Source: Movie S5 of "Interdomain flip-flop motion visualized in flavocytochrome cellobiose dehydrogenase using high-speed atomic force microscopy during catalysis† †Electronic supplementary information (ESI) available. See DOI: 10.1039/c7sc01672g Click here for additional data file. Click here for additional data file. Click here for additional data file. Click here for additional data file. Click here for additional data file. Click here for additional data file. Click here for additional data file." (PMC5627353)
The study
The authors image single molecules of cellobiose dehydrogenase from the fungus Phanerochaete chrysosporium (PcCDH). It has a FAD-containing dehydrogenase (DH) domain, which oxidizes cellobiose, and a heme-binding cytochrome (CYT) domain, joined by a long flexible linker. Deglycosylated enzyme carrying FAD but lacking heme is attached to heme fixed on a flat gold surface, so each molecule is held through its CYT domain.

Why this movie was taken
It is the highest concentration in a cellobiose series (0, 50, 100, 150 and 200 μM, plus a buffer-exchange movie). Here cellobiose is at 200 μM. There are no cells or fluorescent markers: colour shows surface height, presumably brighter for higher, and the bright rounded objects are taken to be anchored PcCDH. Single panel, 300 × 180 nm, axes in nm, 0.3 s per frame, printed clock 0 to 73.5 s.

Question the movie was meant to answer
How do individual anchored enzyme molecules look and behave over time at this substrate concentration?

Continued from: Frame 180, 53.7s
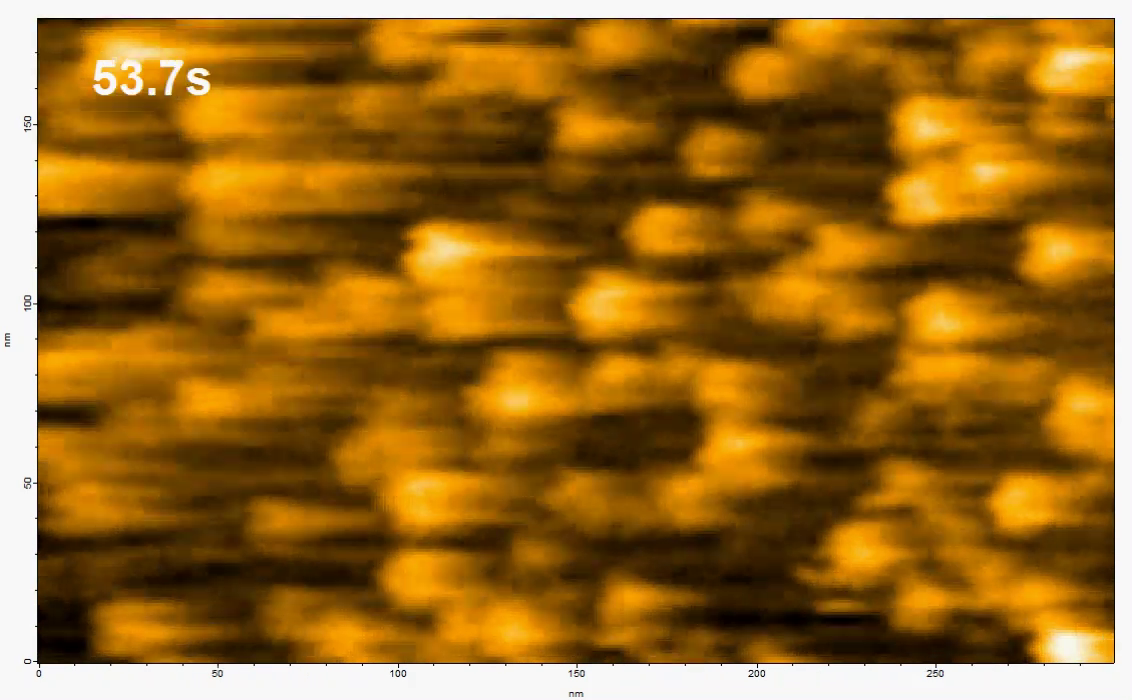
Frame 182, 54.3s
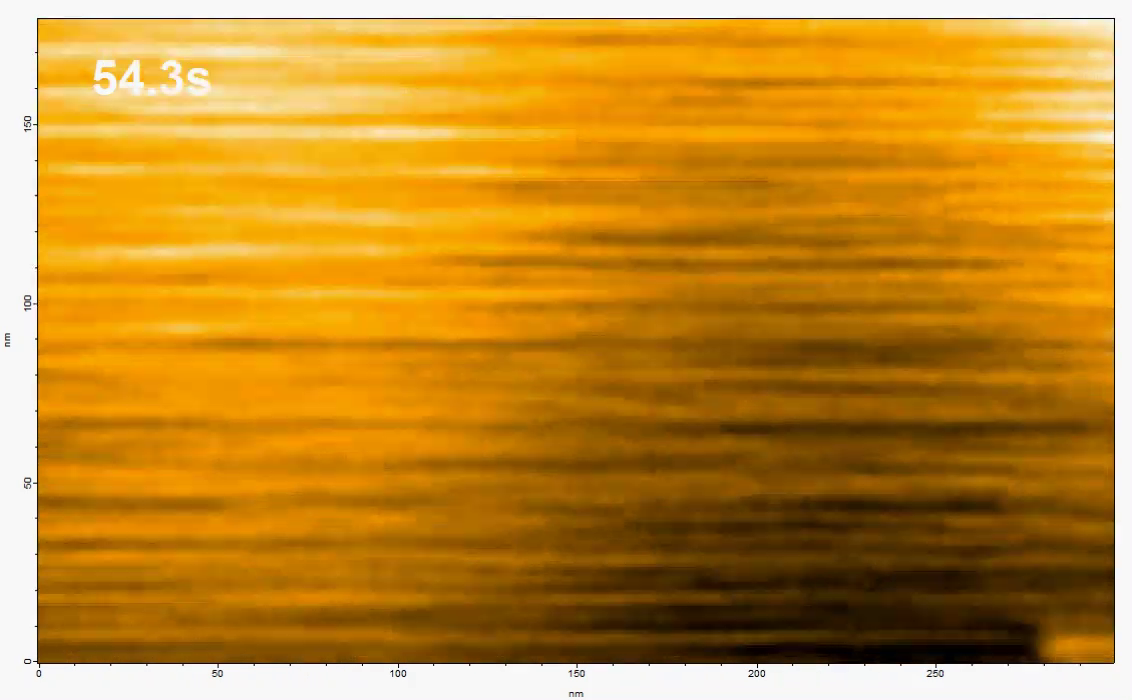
The enzymes have probably not left the surface; the tip has largely stopped touching them, so their behaviour goes unrecorded here. At 54 s the molecules on the left dissolve into streaks, while the tall bodies toward the right, including the upper-right trio, still stand in the same relative positions. By 54.3 s all are gone except a trace of the very tall object at the lower right corner.

Dozens of separately anchored proteins would be unlikely to detach together within 0.6 s, and a substrate-driven change would not favour one side or spare the tallest object. A tip lifting away from a slightly tilted surface would do both, which strengthens the loss-of-tracking explanation I gave for the tails at 53.7 s. The streaks therefore say nothing about DH motion or cellobiose turnover. If the same pattern of neighbours returns when the tip re-engages, the heme–CYT anchors held; a changed pattern could reflect detachment or a different imaged area.

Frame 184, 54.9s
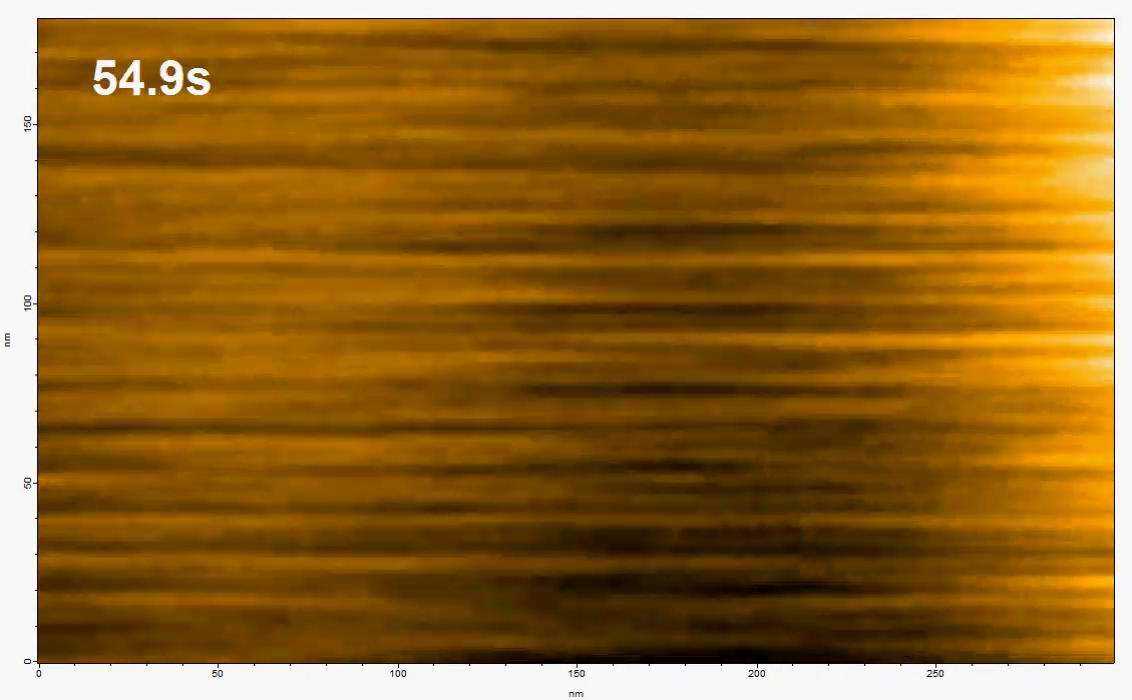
The enzymes' behaviour goes unrecorded here, because the tip is now probably clear of the surface everywhere. Even the very tall object, still traced at the lower right at 54.3 s, is gone by 54.6 s, and at 54.9 s no protein outline remains. That the tallest object vanished last is what a withdrawing tip predicts, so it supports loss of tracking over mass detachment.

The broad rise along the right side spans the whole height of the field and has no molecular edges, so it is probably scanner or feedback background, not protein gathering there. The streaks carry no information about DH motion either.

The enzymes are presumably still in cellobiose, and any turnover would continue unseen, since catalysis does not depend on the tip. This gap should therefore not be counted as a quiet or a mobile spell for any molecule.

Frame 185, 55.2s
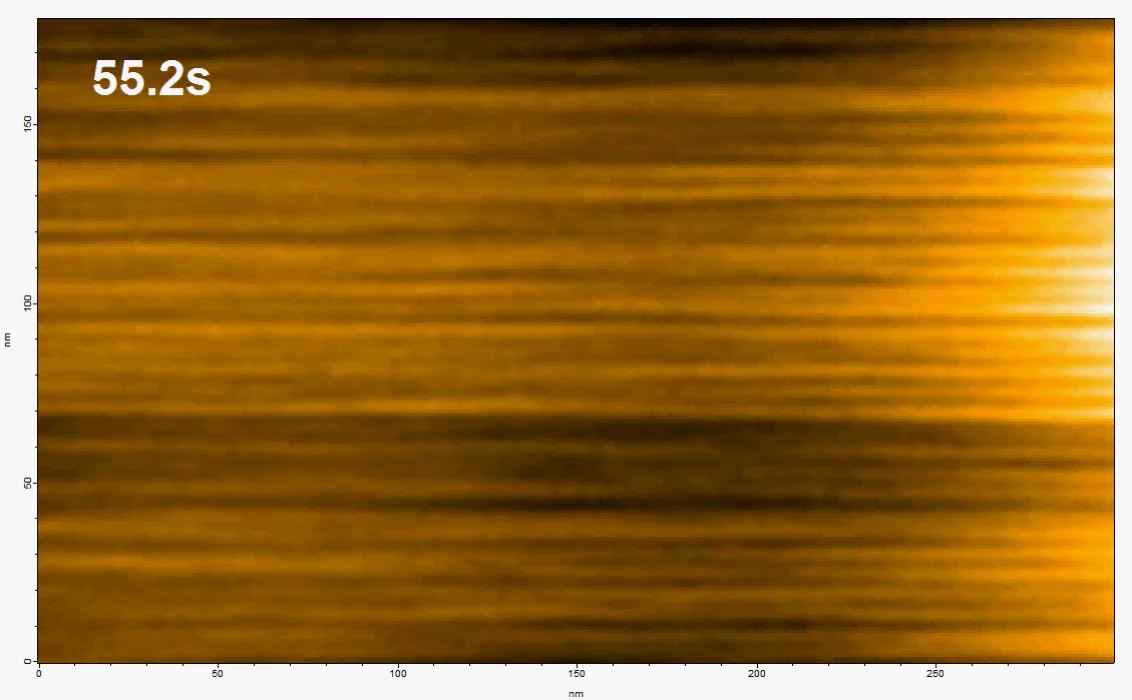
The enzymes remain unobserved: no protein outline has returned by 55.2 s, so this interval neither adds to nor weakens the evidence for DH mobility. The bands have shifted since 54.9 s, but they run the full width of the field, including one abrupt step in height. No single anchored protein could produce that, so it is probably the feedback signal wandering while the tip is off the surface.

Individual molecules have now been out of sight for about a second. Whether that spans many catalytic cycles or none depends on the electron acceptor available, which is not known here, but earlier in this movie loose parts rearranged within one 0.3 s frame. If the molecules reappear with altered lobes or extensions, those changes therefore cannot be timed or counted as single events. The positions of the anchored bodies will be the more reliable test of whether they stayed attached.

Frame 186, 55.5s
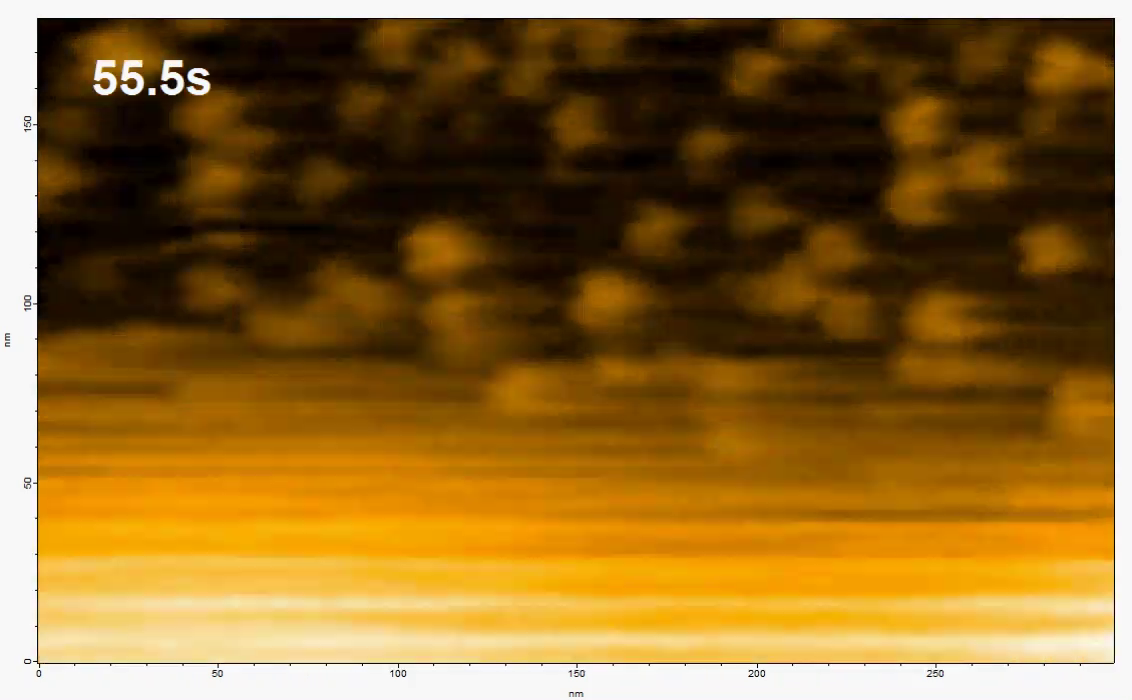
The enzymes were still on the surface during the gap. By 55.5 s, separate proteins are back across the upper half of the field, and the upper-right trio reappears as three compact bodies in its familiar triangle. Independent proteins that had detached would be very unlikely to settle again in that arrangement within about a second, so this supports loss of tracking, and the heme–CYT anchors probably held, at least for these molecules.

The lower part remains unreadable: the apparent height rises smoothly toward the bottom and buries most outlines, probably because the tip was settling back onto the surface during this scan. Those molecules cannot yet be called present or absent. The large height range also makes all the proteins look dim, which does not mean that DH domains have lowered.

Several molecules still have low lobes or sideways tails, but the tip may not yet follow the surface closely enough to assign these to DH motion.

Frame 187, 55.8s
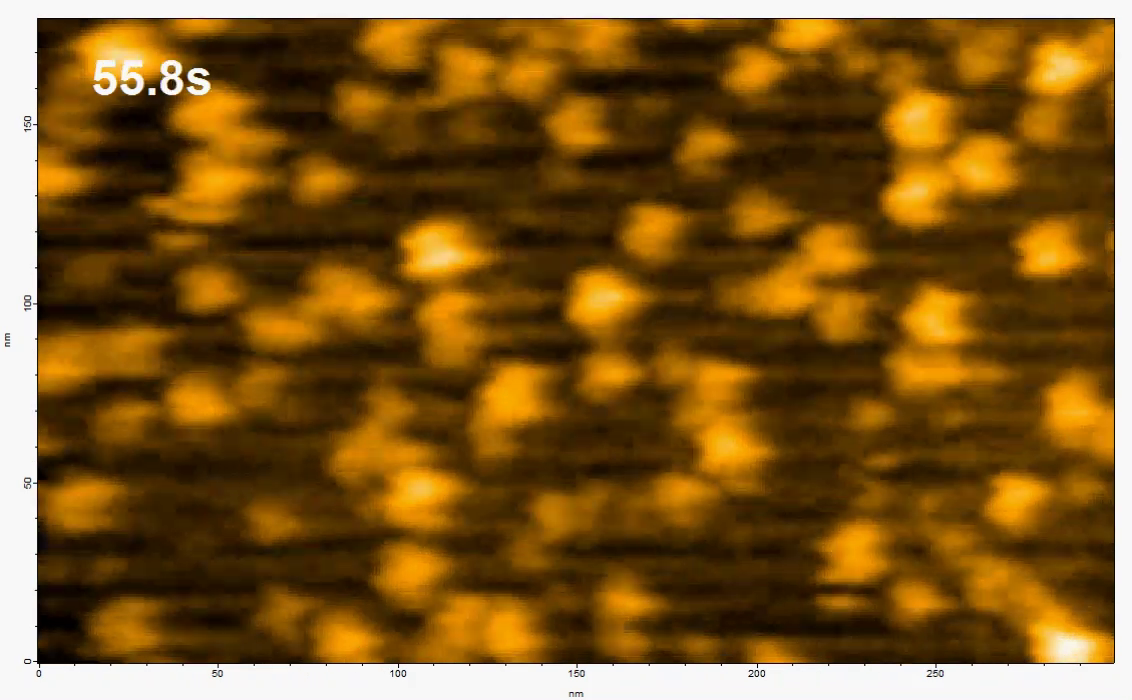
The anchored enzymes came through the gap: separate proteins now fill the lower half of the field too, where nothing could be read at 55.5 s. The upper-right trio keeps its triangle, and the very tall object is back at the lower right corner, where it was last traced at 54.3 s. This argues further against mass detachment and for the heme–CYT anchors holding, although the loss of a few molecules cannot be excluded. The proteins look taller because the height range has recovered, not because DH domains rose.

Mobility is also readable again. An enzyme at upper left has a striped, low fringe beneath its steady body, and a tall protein at lower right has a thin, broken streak below it. Most other molecules look smooth, so local motion is likelier than poor tracking. Loosely tethered DH would fit, as would weakly attached protein. Similar behaviour before and after suggests the interruption did not abolish flexibility, but says nothing about turnover.

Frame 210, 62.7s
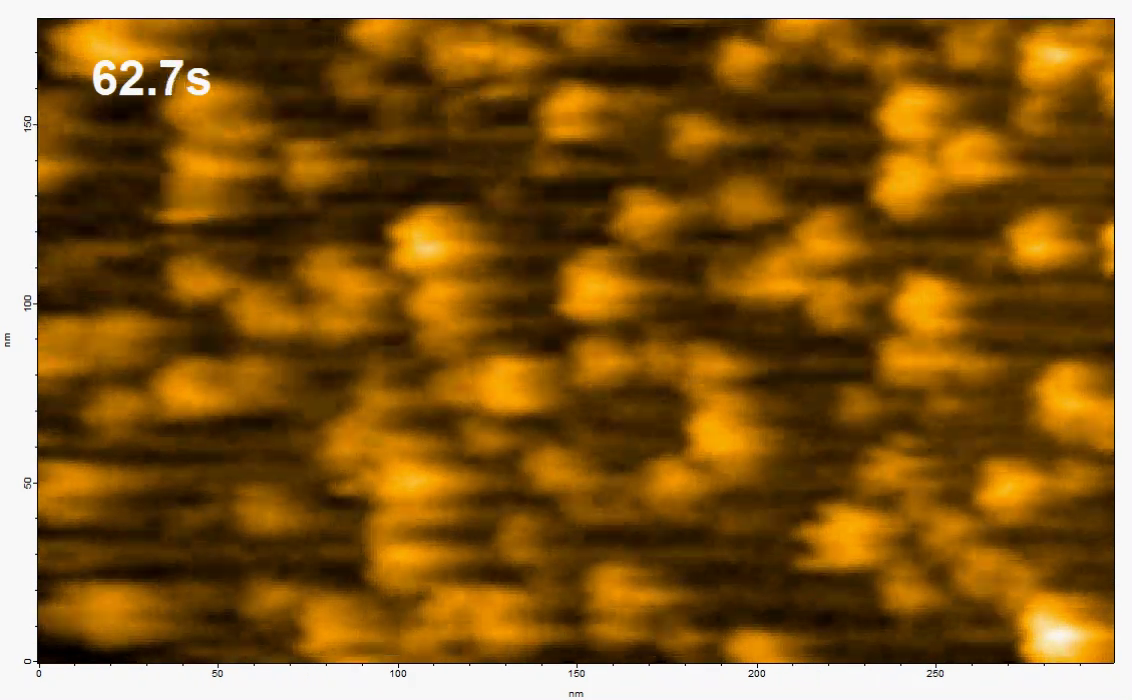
The upper-left enzyme keeps its body in place while a loose part beneath it changes position repeatedly, the clearest single-molecule flexing since the gap. The part is a small lobe at 56.7 s, is hardly detectable at 57.6–58.5 s and returns as broken streaks at 59.4 s, so it probably moved between scan lines. By 60.3 s the streaks are gone and a low lobe juts from the body's side. Streaks return, at 61.5 s the lobe hangs below, and at 62.7 s it is a broad block cut off abruptly, as if it moved away mid-scan. DH on its linker visiting several resting positions around its anchored CYT would explain this, though a loosely held neighbour could too.

At lower right, the tall protein becomes ragged along one side, and streaks above it gather into a low lobe by 62.7 s. Lower left of centre, two separate enzymes become bridged by striped material.

The upper-right trio and most other bodies keep their arrangement through about 4 nm of drift. Sideways tails on the left probably reflect poorer tip tracking, so I do not count them as DH motion.

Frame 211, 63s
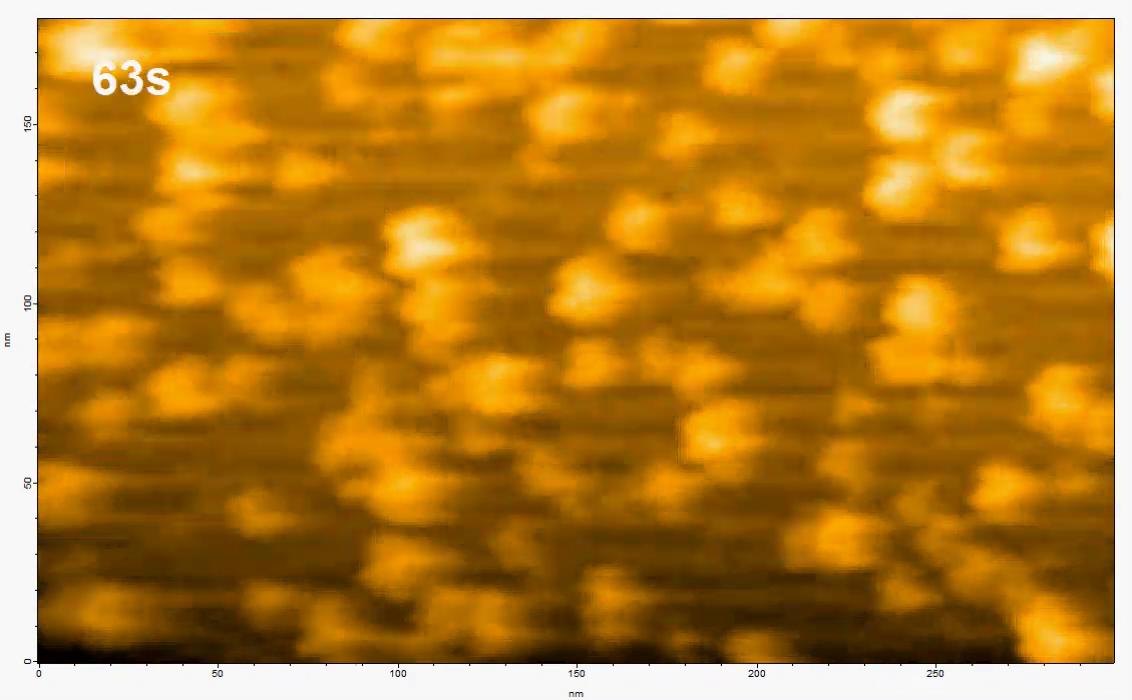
The anchored enzymes hold their places while several loose parts settle within one 0.3 s frame. The bridge between the two enzymes lower left of centre is gone, leaving two separate bodies, so that contact was brief and reversible. Beneath the upper-left enzyme, the broad block that ended abruptly has become a small, separate low lobe. DH stopping at another position on its linker would fit, as would a loosely held neighbour.

The tall protein at lower right loses most of its ragged edge, and the low lobe above it now lies about 10 nm to one side, beyond the slight common drift. The restless part beneath the tall protein right of centre shows no clear change.

The height baseline now slopes across the whole field, bare surface included, so the brighter proteins toward the top are not DH domains rising. The upper-right trio keeps its triangle. These rearrangements are complete within a frame, so their true speed is not resolved, and nothing links them to catalysis.

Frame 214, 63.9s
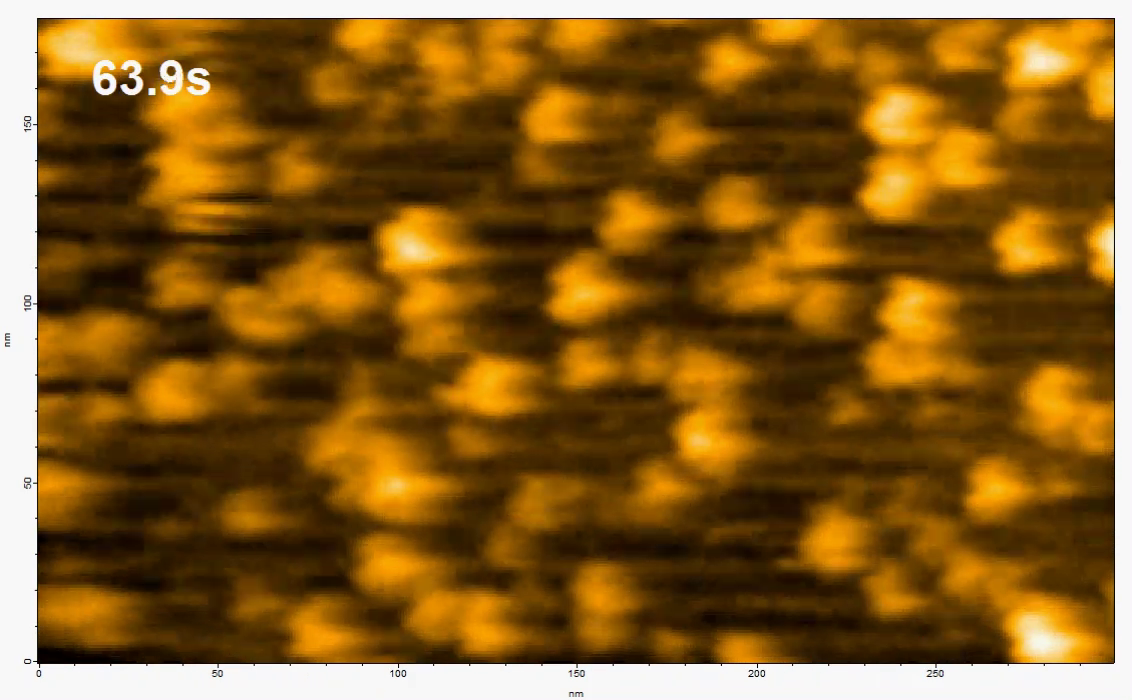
The loose part beneath the upper-left enzyme becomes restless again, so its low lobe at 63 s was only a brief pause. By 63.3 s the lobe has broken into thin streaks. At 63.6 s these lie as two pieces side by side, and by 63.9 s stripes gather under the body's right side while the body itself stays put. A DH domain sampling positions around anchored CYT faster than a frame would explain this; a weakly held neighbour still could.

Above the tall protein at lower right, the low lobe shifts at 63.3 s, is reduced to short streaks by 63.6 s and is undetectable at 63.9 s. It either detached or moved too fast to trace. Low material below centre similarly streaks at 63.6 s, then forms a faint lobe.

The upper-right trio keeps its triangle, so this motion is local. The overall dimming comes from baseline recovery, not lowered proteins.

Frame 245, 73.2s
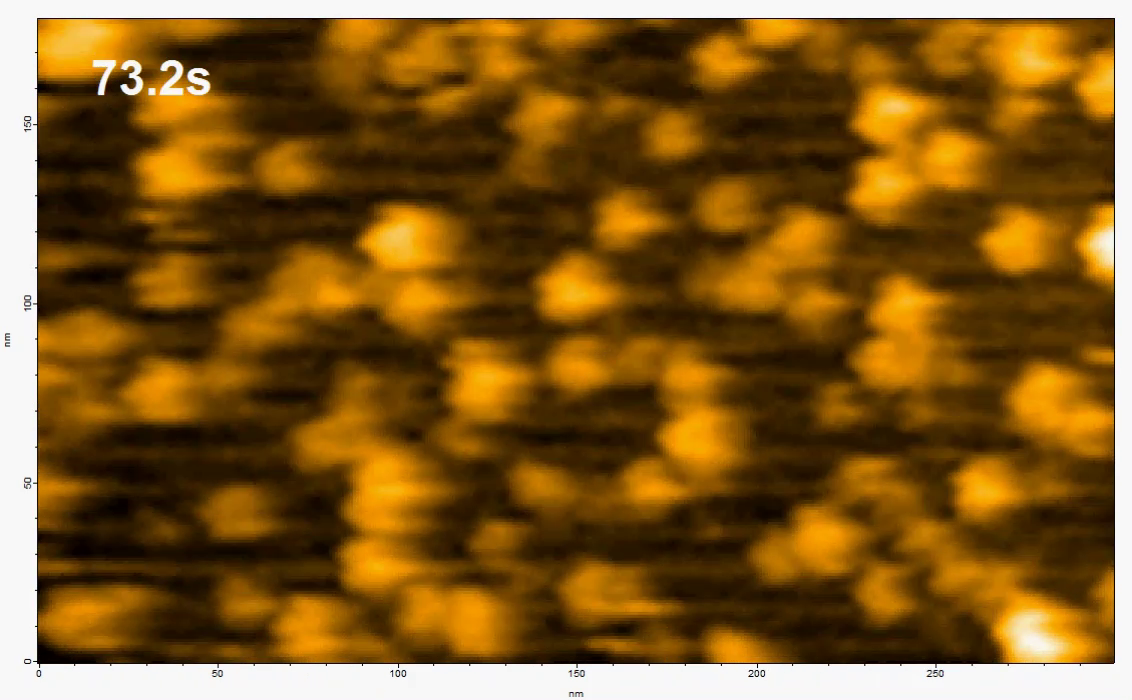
A low part beside the tall protein at lower right now visits several positions around a body that stays put, one of the clearest candidates here for DH moving on its linker around anchored CYT. It is a lobe on the left flank at 65.4 s, breaks into streaks below at 66.9–70.2 s, and by 71.7–73.2 s rests as a distinct lower-left lobe. A loosely held neighbour, or tip pushing, could still do this.

Above the same protein, low material is back by 65.4 s and alternates between streaks and a faint lobe until 73.2 s. The lobe lost at 63.9 s therefore more likely moved too fast to trace than detached for good, although a newly landed protein is possible.

The upper-left enzyme's loose part still streaks, gathers to the lower left by 71.7 s and streaks again. The upper-right trio keeps its triangle through a few nanometres of drift. Anchored bodies with intermittently mobile parts thus persist late in the movie, without visible net loss or link to turnover.

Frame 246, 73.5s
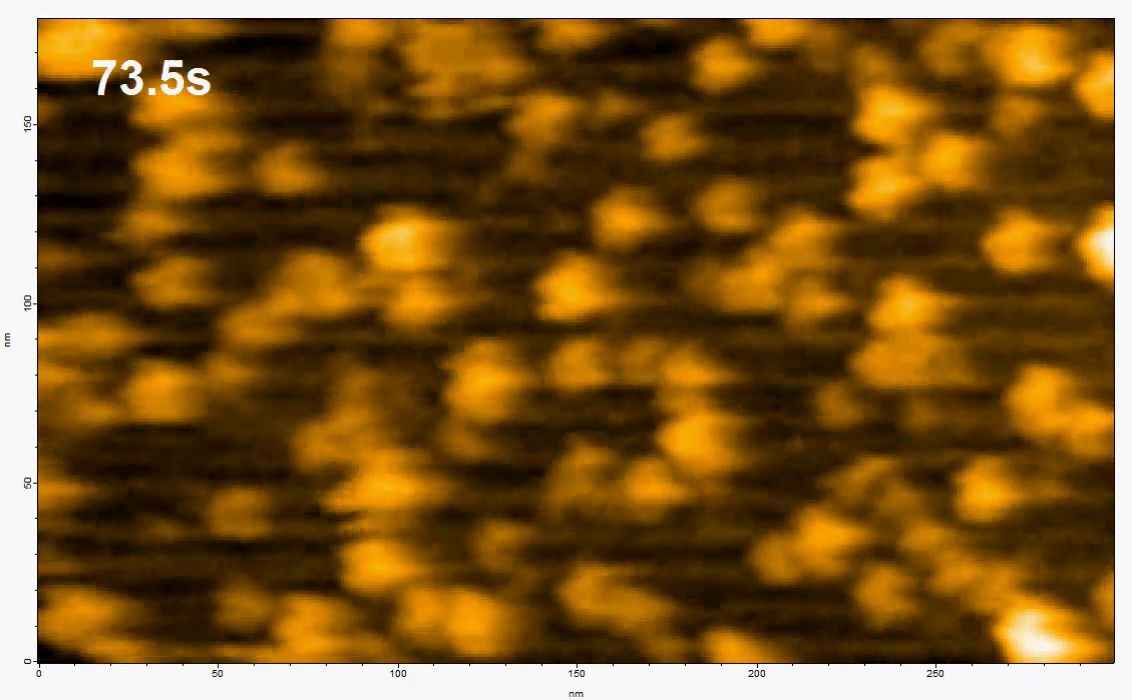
The enzymes are still flexing in the last frame, and one part that looked settled is mobile within 0.3 s. Lower left of centre, a tall two-lobed stack loses its lower lobe to thin streaks, and its upper body gains a ragged edge on one side, while the protein directly below holds its place. DH leaving a resting position on its linker would fit, though two touching enzymes, one displaced by the tip, would look similar.

Other parts change the opposite way. The streaks beneath the upper-left enzyme gather into a small lobe, and the restless part beneath the tall protein right of centre spreads into a broader, rounded patch. The lower-left lobe of the tall protein at lower right stays put, so that pause continues.

The upper-right trio keeps its triangle. At 200 μM cellobiose, most bodies thus stay anchored while some parts move intermittently; this movie alone cannot say whether cellobiose drives it.

